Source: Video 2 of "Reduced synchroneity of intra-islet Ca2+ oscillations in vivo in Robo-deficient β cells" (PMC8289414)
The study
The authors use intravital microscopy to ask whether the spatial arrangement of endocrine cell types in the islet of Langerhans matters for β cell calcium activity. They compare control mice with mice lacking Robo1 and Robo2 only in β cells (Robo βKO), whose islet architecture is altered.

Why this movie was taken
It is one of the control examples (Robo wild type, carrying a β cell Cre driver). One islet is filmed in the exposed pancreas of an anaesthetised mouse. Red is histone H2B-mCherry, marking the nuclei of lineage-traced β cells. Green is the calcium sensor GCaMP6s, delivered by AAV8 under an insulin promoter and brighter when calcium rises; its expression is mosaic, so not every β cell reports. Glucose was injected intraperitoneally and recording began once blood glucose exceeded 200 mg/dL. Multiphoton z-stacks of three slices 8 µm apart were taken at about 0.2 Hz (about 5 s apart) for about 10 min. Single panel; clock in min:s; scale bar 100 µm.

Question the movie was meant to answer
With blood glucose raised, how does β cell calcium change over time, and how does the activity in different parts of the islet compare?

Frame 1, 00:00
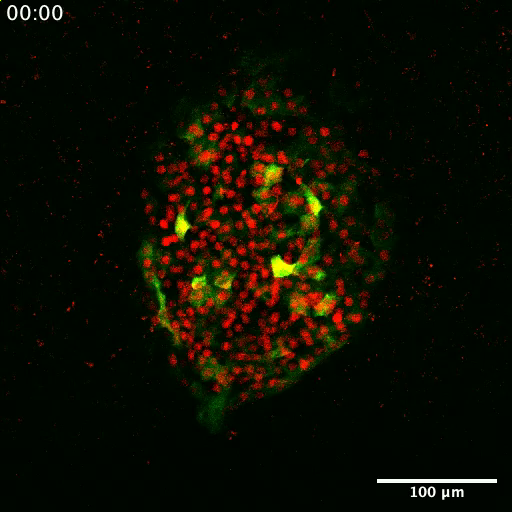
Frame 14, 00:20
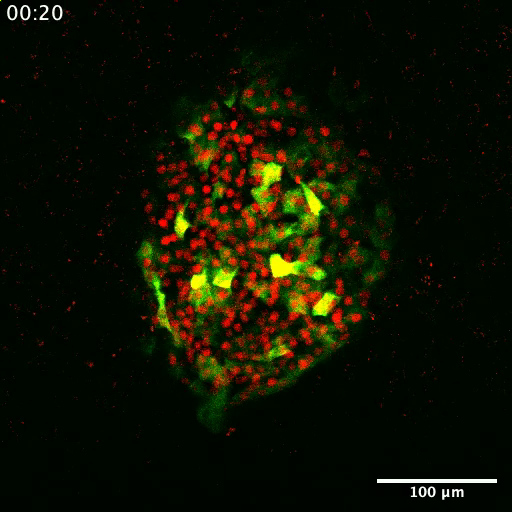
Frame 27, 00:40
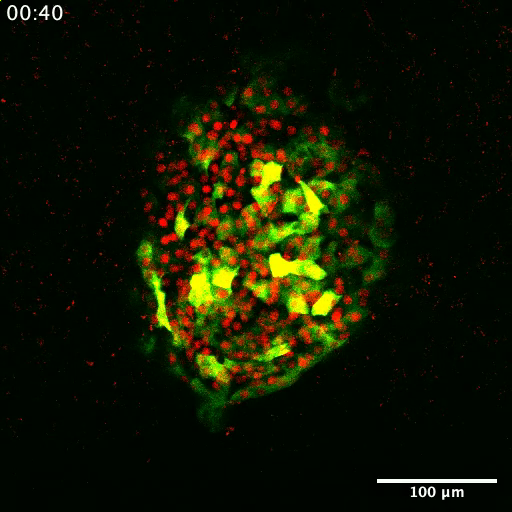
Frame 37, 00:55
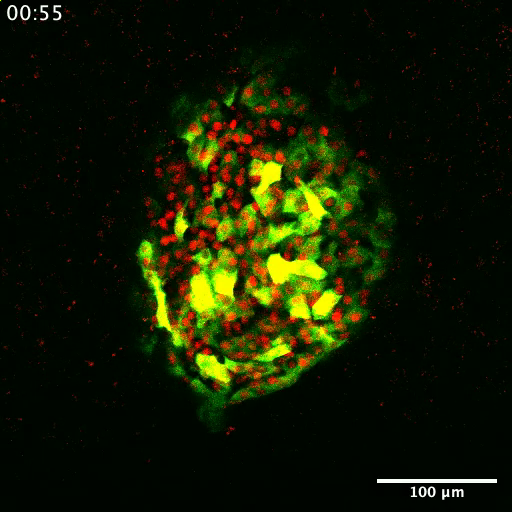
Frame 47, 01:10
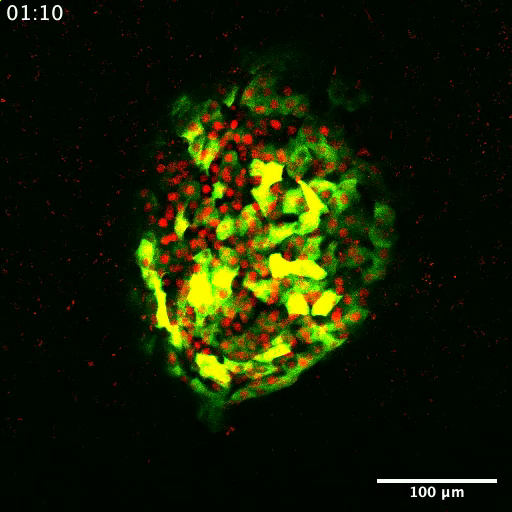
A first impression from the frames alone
One zone is consistently late in both rises. Frames show dense H2B-mCherry nuclei with almost no GCaMP6s rise at 00:40 and again at 08:30, followed by clear perinuclear cytoplasmic signal by 02:15 and 09:35. The cells therefore report and respond, but tens of seconds late. Established knowledge: electrical waves in coupled islets cross such distances in seconds. Inference: a metabolic phase lag, weaker coupling, a higher activation threshold or later glucose delivery by the local blood supply is more likely than one slowly travelling electrical wave.

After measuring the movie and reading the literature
One islet zone switches on late, twice
In one living mouse islet, a patch of insulin cells began both filmed calcium rises about 50 seconds after the lower part of the islet; it was also late to fall, usually by less.

First, the limits: this is one islet, two rises and one fall. The causes proposed cannot be tested, because nothing in the movie reports metabolism, voltage, coupling or blood flow.

Beta cells in an islet are electrically coupled, so a calcium rise usually crosses it in seconds. Here an upper-left zone joined late. I measured rings around red nuclei and kept unsaturated cells. All 15 zone cells reached 20% of the rise later than 90% of the 30 lower-islet cells, in both rises. The median lag was 50 s and then 47 s; whole traces shifted by 48 and 52 s. With saturated cells included it is 34 and 41 s. I drew the zone after seeing the maps, but the order over 92-93 cells, which needs no zone, also repeats (rho 0.70-0.76). The zone is not richer in nuclei, as first described; it looks red because its green comes late.

On the fall, all 15 cells were late as well. That speaks against a high threshold alone, which would make them fall first. The fall lag was 20-25 s at mid-height and 5 s near the end. It was smaller than the rise lag in 11 of 15 cells for rise 1 and 13 of 15 for rise 2. The remainder fit a simple delay, and block-wise fall timing was uncorrelated with the rises. The asymmetry is therefore suggestive only.

Each region's own rise was slow: 48-59 s from 20 to 80%, against 7-13 s in Videos 1 and 7. Half-rise times spread over 3-9 s in Videos 1, 6 and 7, and over 43-63 s without stable order in the unsynchronised Video 5. So 0 of 4 other calcium movies show this lag.

I favour regional differences in metabolic drive or excitability that set recruitment along a slow ramp; a uniform delay is the main rival. Late glucose arrival is unlikely, as the lag recurs at eight minutes and tracer fills another control islet within seconds.

The paper plots control lags up to about 34 s and some very slow speeds, one value per islet. Its author response shows a simulated graded phase map with differing intrinsic frequencies. Early and late regions, and a glucokinase effect on them, are published for isolated islets; staggered first activation for slices. What remains is a clear in vivo example, repeated in two rises, with a possible rise-fall difference that needs more cycles and islets.

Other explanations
1. Uniform phase delay (about 22%). For: late on and late off in 15 of 15 cells. Against: median fall lag 5-25 s vs about 50 s on the rise; but 2-4 of 15 cells fit it, and there is one ragged fall. 

2. Higher activation threshold alone (about 7%). For: late onset. Against: predicts the zone goes off first; 0 of 15 cells fall earlier than the lower-islet median. 

3. Weak coupling of the zone (about 8%). For: would allow neighbours to drift apart. Against: repeatable order, final fall within 5 s at 20%. Coupling not measured. 

4. Later glucose delivery (about 4%). Against: recurs at about 8 min with no known new bolus; in another control islet tracer half-rise spans 5.8-7.8 s (5-95%), and Fig 6F shows near and far areas filling within a few seconds. Flow in this islet was not imaged. 

5. Saturation, brightness, drift or focus (about 4%). Against: unsaturated and amplitude-matched cells show it; red sharpness was checked only at 235-320 s; the method returns short spreads in Videos 1, 6, 7. For: including saturated cells changes the lag to 34-41 s. 

6. A single fast electrical wave: does not fit the 20-200 um/s quoted in PMC3554663, which would cross this field in about 15 s or less.

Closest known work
Nearest: PMC11820133 (opened in passages). Isolated islets, 3D: early cells depolarise and repolarise first, late cells last; the wave axis changes in 57% of 25 islets; a glucokinase activator stabilises it and lengthens the lag. Same: early and late regions of slow oscillations. Different: in vitro. Its lag in seconds was not obtained. 

PMC8289414 (source, opened): phase lags up to about 34 s and slow speeds in control islets in vivo, and a simulated phase map. Different: no regional timing for this islet. 

PMC3554663 (opened in passages): slices; first activation staggered by median 41 s (24-62) after the first cell, with no regular spatial pattern in the example; later waves about 92 um/s. Different: first response only. 

PMC8988149, PMC6624746, PMC10803032 (opened in passages): heterogeneous activation delays; model of them; phase lag larger between distant cells. 

Left as new: a roughly 50 s regional lag repeated in two rises in vivo, with a smaller lag on the single fall.

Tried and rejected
Pixelwise 50% map of the whole islet (contaminated by saturated cells). Block-wise fall timing: went against the reading, spread 109 s and uncorrelated with the rises (rho -0.15, -0.07), with ragged multiple crossings at 245-310 s. Cell-wise fall order does correlate with the rises (rho 0.31-0.54), and last-crossing timing gives the same zone lag. Plane wave: low R2 (0.29-0.36). Nucleus density as the zone's mark: not true. Focus loss in the 245-300 s dips: slight red softening at 270 and 285 s only. Needed but impossible here: more falls in this islet, flow, metabolism, coupling.

